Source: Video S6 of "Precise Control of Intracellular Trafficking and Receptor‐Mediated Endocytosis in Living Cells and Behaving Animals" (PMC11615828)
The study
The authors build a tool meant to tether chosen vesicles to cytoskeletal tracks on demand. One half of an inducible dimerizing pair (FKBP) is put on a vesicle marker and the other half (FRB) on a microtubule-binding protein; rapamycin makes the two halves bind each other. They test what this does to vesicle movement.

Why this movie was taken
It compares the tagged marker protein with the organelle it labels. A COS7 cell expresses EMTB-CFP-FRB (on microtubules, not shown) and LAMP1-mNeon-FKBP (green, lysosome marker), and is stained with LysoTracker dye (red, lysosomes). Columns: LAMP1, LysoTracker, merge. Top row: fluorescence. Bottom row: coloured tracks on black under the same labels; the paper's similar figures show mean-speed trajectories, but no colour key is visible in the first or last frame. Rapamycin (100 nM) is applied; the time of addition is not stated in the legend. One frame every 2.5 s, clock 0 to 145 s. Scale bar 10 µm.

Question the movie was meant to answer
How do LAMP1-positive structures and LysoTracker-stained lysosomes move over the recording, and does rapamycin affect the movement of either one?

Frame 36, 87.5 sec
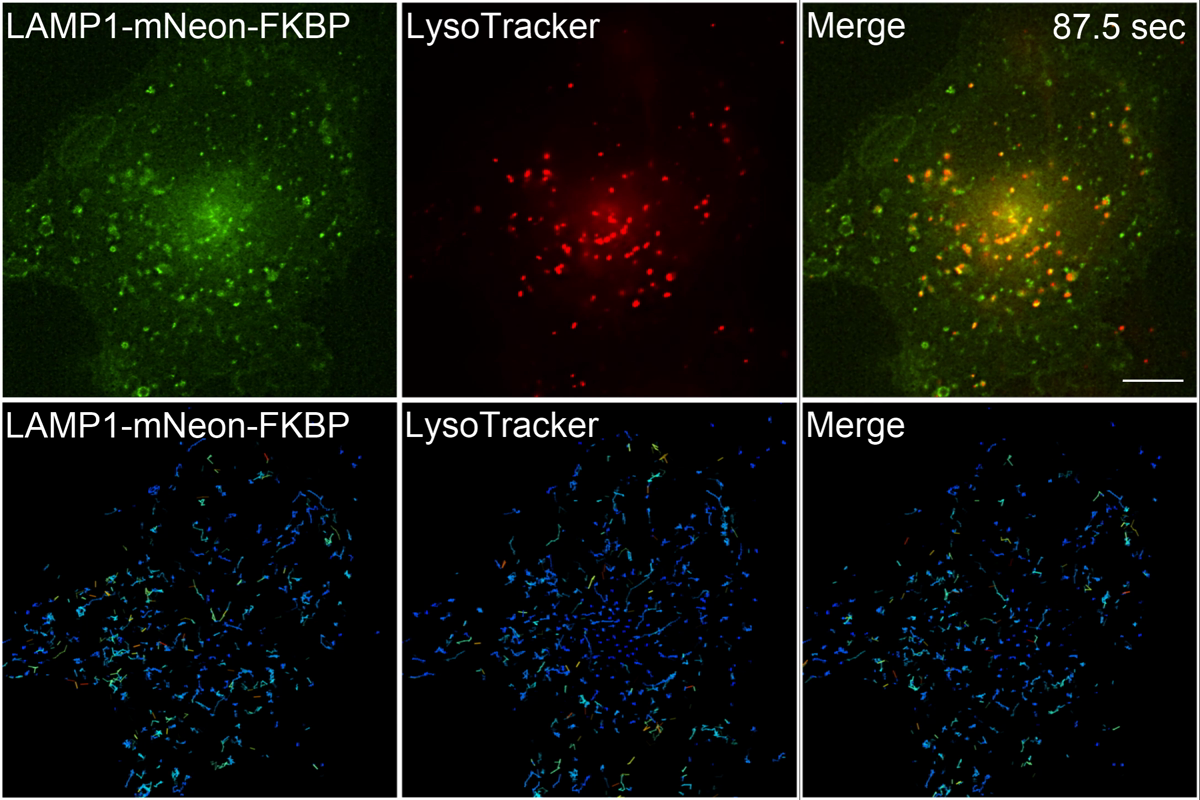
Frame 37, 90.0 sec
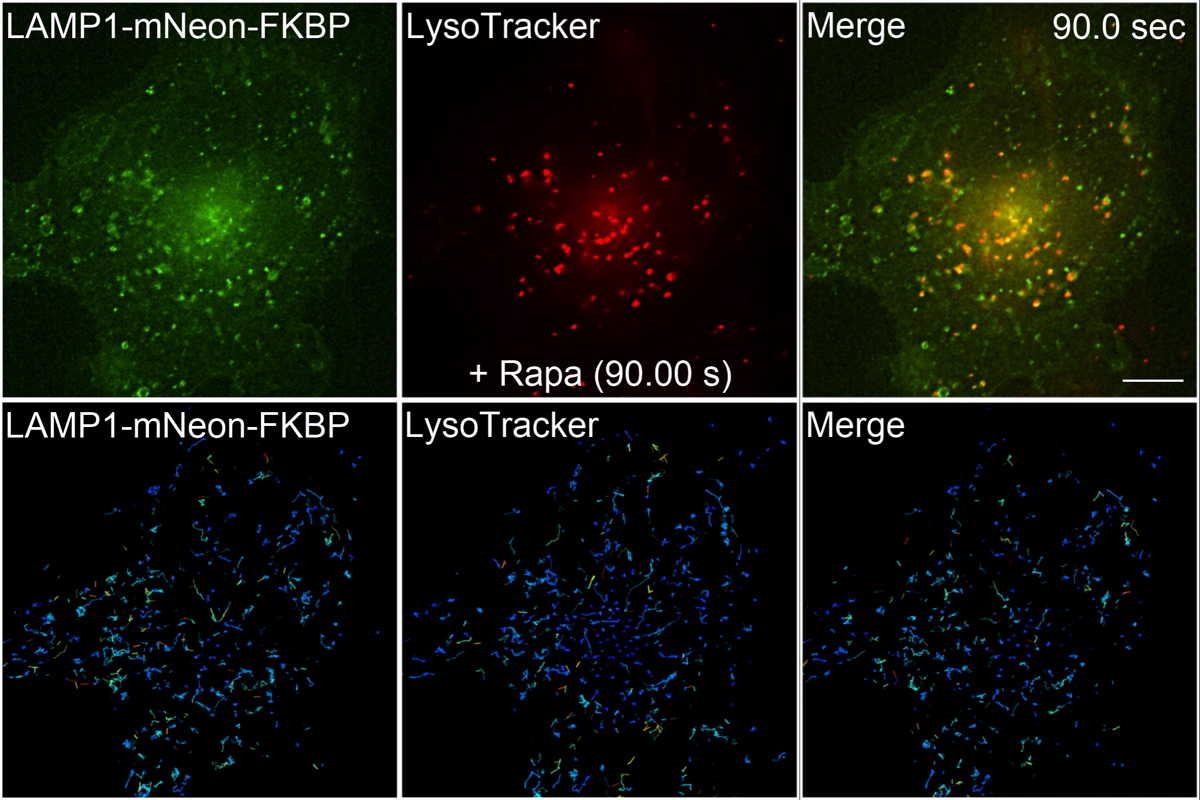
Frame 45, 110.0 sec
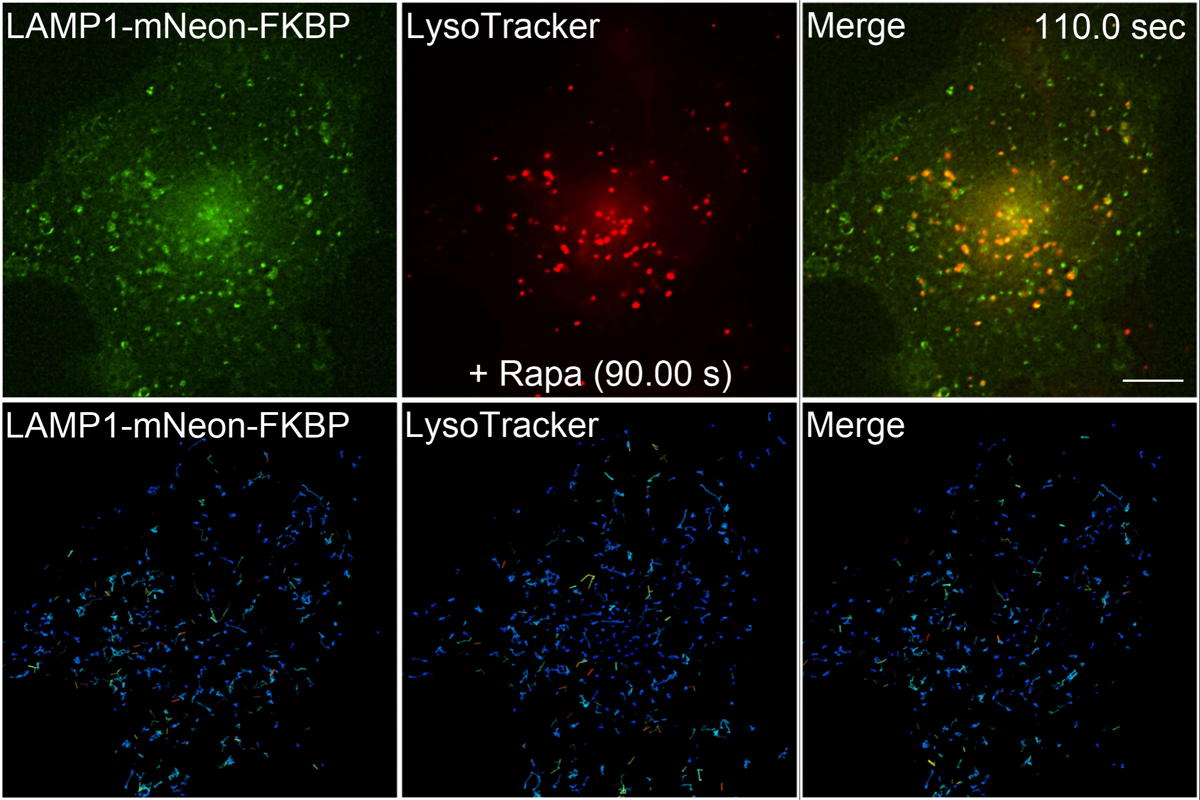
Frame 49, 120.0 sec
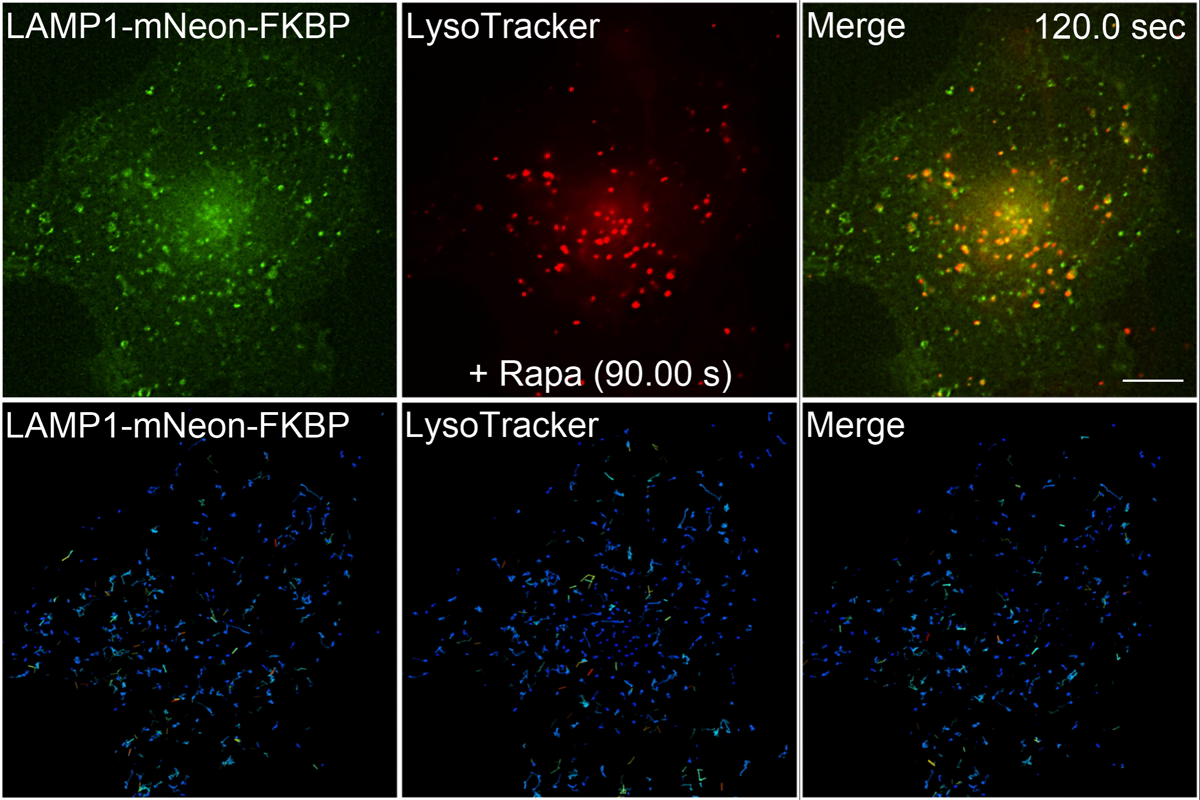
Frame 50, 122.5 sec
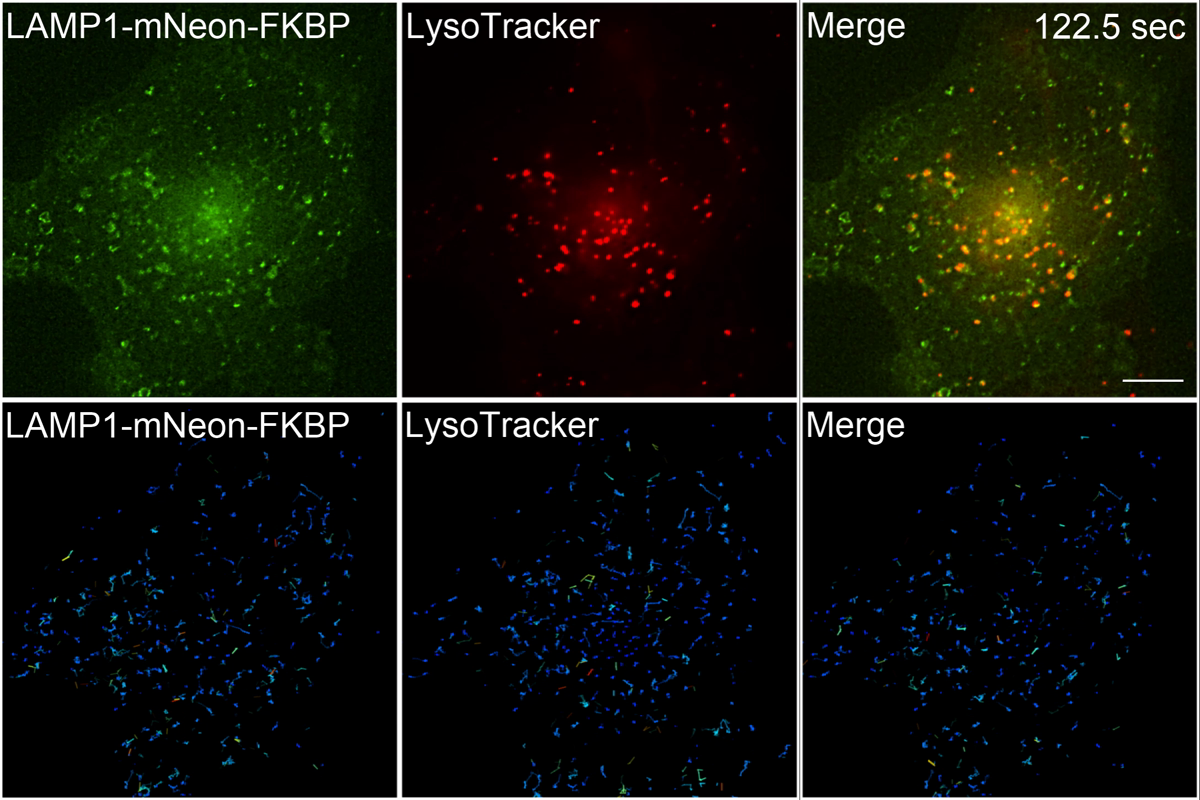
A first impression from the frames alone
LAMP1 on one vacuole changes from an even ring to a lasting crescent as organelles arrest. Seen: the rim is complete through about 85 s, uneven at 87.5-90 s, and a bright crescent by 97.5 s that persists to the end. Known: membrane proteins diffuse within a vacuole membrane, and rapamycin links FKBP to FRB. Inference: LAMP1-FKBP slides in the membrane and is trapped where it touches EMTB-bearing microtubules, forming a growing adhesion patch. The tether would then strengthen itself by concentrating links at the contact and depleting LAMP1 elsewhere. The background does not predict this. Flattening, tilt or focus change of a single vacuole remain possible.

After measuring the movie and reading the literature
Tethered lysosome protein gathers into lasting crescents
When a drug hooks a lysosome surface protein to microtubules, the protein gathers on one part of some large organelles within about 20 seconds (4 of 6 measured in one cell, 1 of 2 in another), and on the one clear ring with microtubules imaged that part faces them.

What is missing comes first. No membrane dye, z-stack, photobleaching or vehicle control with large LAMP1 rings exists in these movies, and the main movie does not show microtubules. The redistribution is seen; its cause is inferred.

The reader's crescent is real and not confined to one vacuole. In Video S6 the lower vacuole of the left-hand pair has an even LAMP1 rim until about 87 s, and from about 92-97 s a bright crescent that lasts to the end. Rim unevenness rises from 0.36 to 0.59, and the centre and dim side fall to background. Unevenness rose in all six rings measured, but only four are clear with total signal kept within 5%; two lost 20-25%, and one of those is clipped by the panel edge. Rings were picked by eye. Some bodies did not change, and the far-left vacuole was beaded before the drug.

A large, flat, smooth vacuole near the upper left edge breaks into bright arcs and streaks at almost unchanged mean brightness, while cytoplasm and background textures stay about level in single frames. It begins with the arrest of movement, a frame or two before the printed label.

Video S3 adds microtubules in a second cell. One of two rings becomes a crescent just after rapamycin. Its bright side faces a microtubule bundle, and its match with EMTB rises from at most 0.05 to 0.56-0.90, although part of that comes from a change in the EMTB image, and its FRET colour does not match the crescent angle for angle. The second ring changes weakly, loses 17% of its signal, and its EMTB match does not rise.

The best reading, about 75%, is diffusion and capture: LAMP1-FKBP wanders in the membrane until FRB on a microtubule holds it. Focus change or deformation may explain some rings. That the tether strengthens itself is untested; hence 'partly supported'. S4, S5 and S9 could not test it, and LAMP3 in S13 showed no clear switch.

The paper reports FRET and slowing for LAMP1, half times near 11 s, and plots speed. I found no mention of the marker moving within an organelle; Fig S3 contains the crescent, unmarked. The nearest opened work is kinesin collecting along microtubules on fluid bilayers in vitro; LAMP1 is normally uniform on late phagosomes. What remains new is the drug-timed re-sorting of a lysosomal protein in living cells. Next: neutral membrane dye, z-stacks and EMTB imaging on enlarged lysosomes.

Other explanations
1) Tilt, flattening or focus change (~10% as main cause; likely contributes to rings C and A, whose totals fall 20-25%). For: no z-stack. Against: total kept in 4 of 6, panel mean and bright-spot contrast steady.
2) Vacuole deformation or zippering around microtubules with LAMP1 still evenly spread (~10% alone, plausible as an addition). For: some outlines become angular. Against: opposite rim and centre of the named vacuole fall to background.
3) Arrest freezes a pattern that normally fluctuates (~3%). For: the far-left vacuole and one LAMP3 ring were uneven without drug. Against: single-frame CV also rises, and ring B is 0.13±0.04 before and 0.41±0.05 after.
4) Deconvolution or compression (~1%): the Methods use deconvolution and it may sharpen contrast, but it does not explain timing with the drug in two cells.
5) Rapamycin acting through mTOR (~1%): unlikely in 10-20 s; no control with large rings.

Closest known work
Nearest opened: PMC6610617 (passages). Membrane-coupled GFP-kinesin accumulates by lateral diffusion on static microtubules lying on a supported bilayer without ATP, saturating within about 1 h; the authors suggest the same could occur on vesicles in vivo. Same: mobile linker captured along a microtubule. Different: in vitro, a motor, slow, no drug trigger. Also opened: PMC4752818 (passages): dynein clusters on late phagosomes while LAMP1 is uniform around them. Same: uneven linker on a lysosome-related membrane. Different: natural motor and lipid domains; LAMP1 is their even control. Not opened, search openings only: PMC13692045 (BOLT trapping) and PMC7090928 (membranes remodelled by microtubule tips). What is left as new: drug-timed re-sorting of LAMP1 within single lysosomal vacuoles in living cells.

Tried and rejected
Focus or intensity jump: not seen overall. Resolvable LAMP1 rings in S4, S5, S9: none usable. LAMP3 rings in S13: no clean switch. FRET colour as a map of contact: failed on the S3 top ring. EMTB match on the second S3 ring: no rise with drug. Registering the Fig S6 EMTB image with the streaks: not possible with an undated figure panel. Self-strengthening tether: nothing in the data measures it.

